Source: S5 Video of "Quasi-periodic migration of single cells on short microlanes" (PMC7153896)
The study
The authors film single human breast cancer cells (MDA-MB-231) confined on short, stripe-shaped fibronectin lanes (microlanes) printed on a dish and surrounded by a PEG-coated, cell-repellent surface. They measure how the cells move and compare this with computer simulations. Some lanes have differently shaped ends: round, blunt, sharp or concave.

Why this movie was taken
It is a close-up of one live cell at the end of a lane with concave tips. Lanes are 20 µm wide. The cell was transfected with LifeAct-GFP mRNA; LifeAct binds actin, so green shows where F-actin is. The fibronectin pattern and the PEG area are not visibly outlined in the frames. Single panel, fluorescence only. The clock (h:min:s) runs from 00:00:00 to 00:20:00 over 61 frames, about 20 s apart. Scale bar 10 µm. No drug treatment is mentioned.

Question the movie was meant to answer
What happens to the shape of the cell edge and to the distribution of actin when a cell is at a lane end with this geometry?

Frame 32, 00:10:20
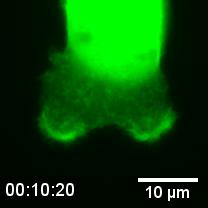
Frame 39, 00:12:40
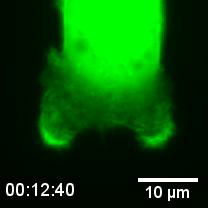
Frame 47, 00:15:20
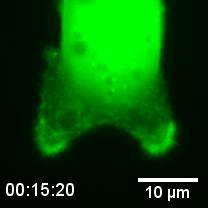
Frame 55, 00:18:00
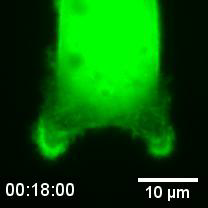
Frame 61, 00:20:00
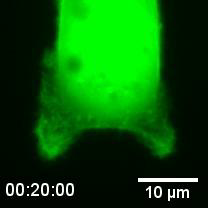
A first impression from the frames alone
The free edge switches between flat-floored and round, loosely in step with body movement. Frames show a flat floor at about 11:20-13:00, a rounded arc at about 13:40-17:00, and a flatter floor with tight shoulders at about 17:40-20:00. The thick body advances clearly at 10:20-12:40 and again at 15:20-18:00, and slows in between. Known: uniform line tension against uniform cortical tension between two anchors predicts a near-circular arc, so a flat floor needs something more. Inference: cytoplasmic pressure or residual attachments at the shoulders may reshape the edge, so the simple arc model in the notes is incomplete. Shape appears to lag movement, so the link is tentative.

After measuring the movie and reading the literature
Edge between two cell prongs briefly flattens
In one cell the curved edge between two prongs really flattened once, for about 80 seconds, but its average position hardly changed relative to the printed lane end and no link with the cell body's movement could be shown.

What could not be shown comes first. The proposed link between edge shape and body movement has no support: 0 of 20 tests beat surrogate data, and one cell with two speed cycles could not establish it. Repetition cannot be tested, since neither of the two other movies opened shows a concave lane end. No adhesion or myosin marker exists, so mechanism is untested.

What is seen: a breast cancer cell splits into two prongs at a lane end cut out as a half circle, and the edge between them changes shape. One early flat floor is real. From about 12:00 to 13:20 the flatness index falls to 0.06, where circles give 0.22-0.24 and a flat floor 0. With the main edge definition all 5 frames of this event count as flat and none of the other 24 do; across 25 variants of the analysis each is flagged 14-20 times and any other frame at most 8. The gradient-based edge is less clean and also marks three later frames. Error from a circle does not single out this stage. Before it the edge is an irregular notch; after it a rounded arc. The late "flat" stage is mostly a wider, shallower arc of about 9.5 µm radius.

The first reader treated the edge as strung freely between anchors. The paper's figure draws the printed boundary here as a 10 µm-radius half circle. The average edge position relative to it changes by only 0.17 µm between stages, whatever registration is used; the absolute offset is uncertain by about 1 µm. So shape varies around a nearly fixed mean near a printed boundary, and departures from an ideal arc need no pressure.

In the first half flatness goes with an outward middle edge (-0.69 to -0.79), but this fails in the second half and the two measures share pixels. I infer a transient protrusion onto the repellent coating, an event the paper describes in general; no bright actin band at the floor confirms it. A push by the body looked possible, because the edge gets shallower as the body nears, but after detrending the relation reverses.

The paper reports splitting, conformity to the tip and transient excursions, and shows this cell in Fig 7d, but not edge curvature over time. What remains new is a shape time course in one cell: a small fluctuation of a known kind, with low interest.

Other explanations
(a) Pressure or push from the advancing body: 8%. For: in frames 49-61 edge depth falls as the body approaches (rho 0.65-0.69 in 3 of 3 edge definitions). Against: after detrending the sign reverses (-0.55 to -0.65, p 0.02-0.05), so the positive value is a shared trend (gap and depth also share the edge position); body 4.9 µm away in the first flat stage; 0 of 20 speed tests positive.
(b) Residual attachments pinning the shoulders: 12%. For: mildly tight shoulders. Untested, no adhesion marker.
(c) Optics or tracing (blur, compression, glow of the saturated body): 10% as main cause, mostly for the late stage. Against: late R 8.6-9.2 µm at thresholds 30-55 for frame 61. For: log-gradient disagrees in frames 49-55 (0.17 against 0.33).
(d) Free arc of line against surface tension between two anchors: 5%. The drawn fibronectin boundary lies close to the edge, so a free span is not needed; not excluded within registration error.

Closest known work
Nearest opened: PMC7153896 (source): same cell; splitting, conformity to the tip, transient protrusion onto PEG with retraction. Left as new: only the measured time course of edge shape, 1 cell.
PMC8391736 (eLife 2021, passages read): U2OS on cross patterns; bridging arcs close to circular (error about 2%), R = line/surface tension, R rising with span, nearly straight arcs in NM IIB knockouts. Same: shape analysis of invaginated edges. Differs: those arcs bridge passivated gaps; stationary shapes.
PMC10427406 (passages read): macrophages extend onto PEG and retract; other cell type, podosomes.
PMC12527913, PMC4167701, PMC10724141: listings only, not opened; concave epithelial gaps and protrusion-retraction cycles.

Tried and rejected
Shape-speed cross-correlation with surrogates: 0 of 20. Flatness-position relation: holds in frames 33-48, fails in 49-61; over 33-61 surrogate p 0.08-0.93. Depth-gap relation: reverses on detrending. Width exponents rejected as jumpy because they hang on one highest pixel. Circle-fit error rejected as a flatness test. Registration shifts: absolute offset from the print not usable below about 1 µm, spread between stages usable. Actin cable at the edge: outermost band dimmer than interior (66-119 against 80-169), so none resolved; a thin one would be missed under blur.

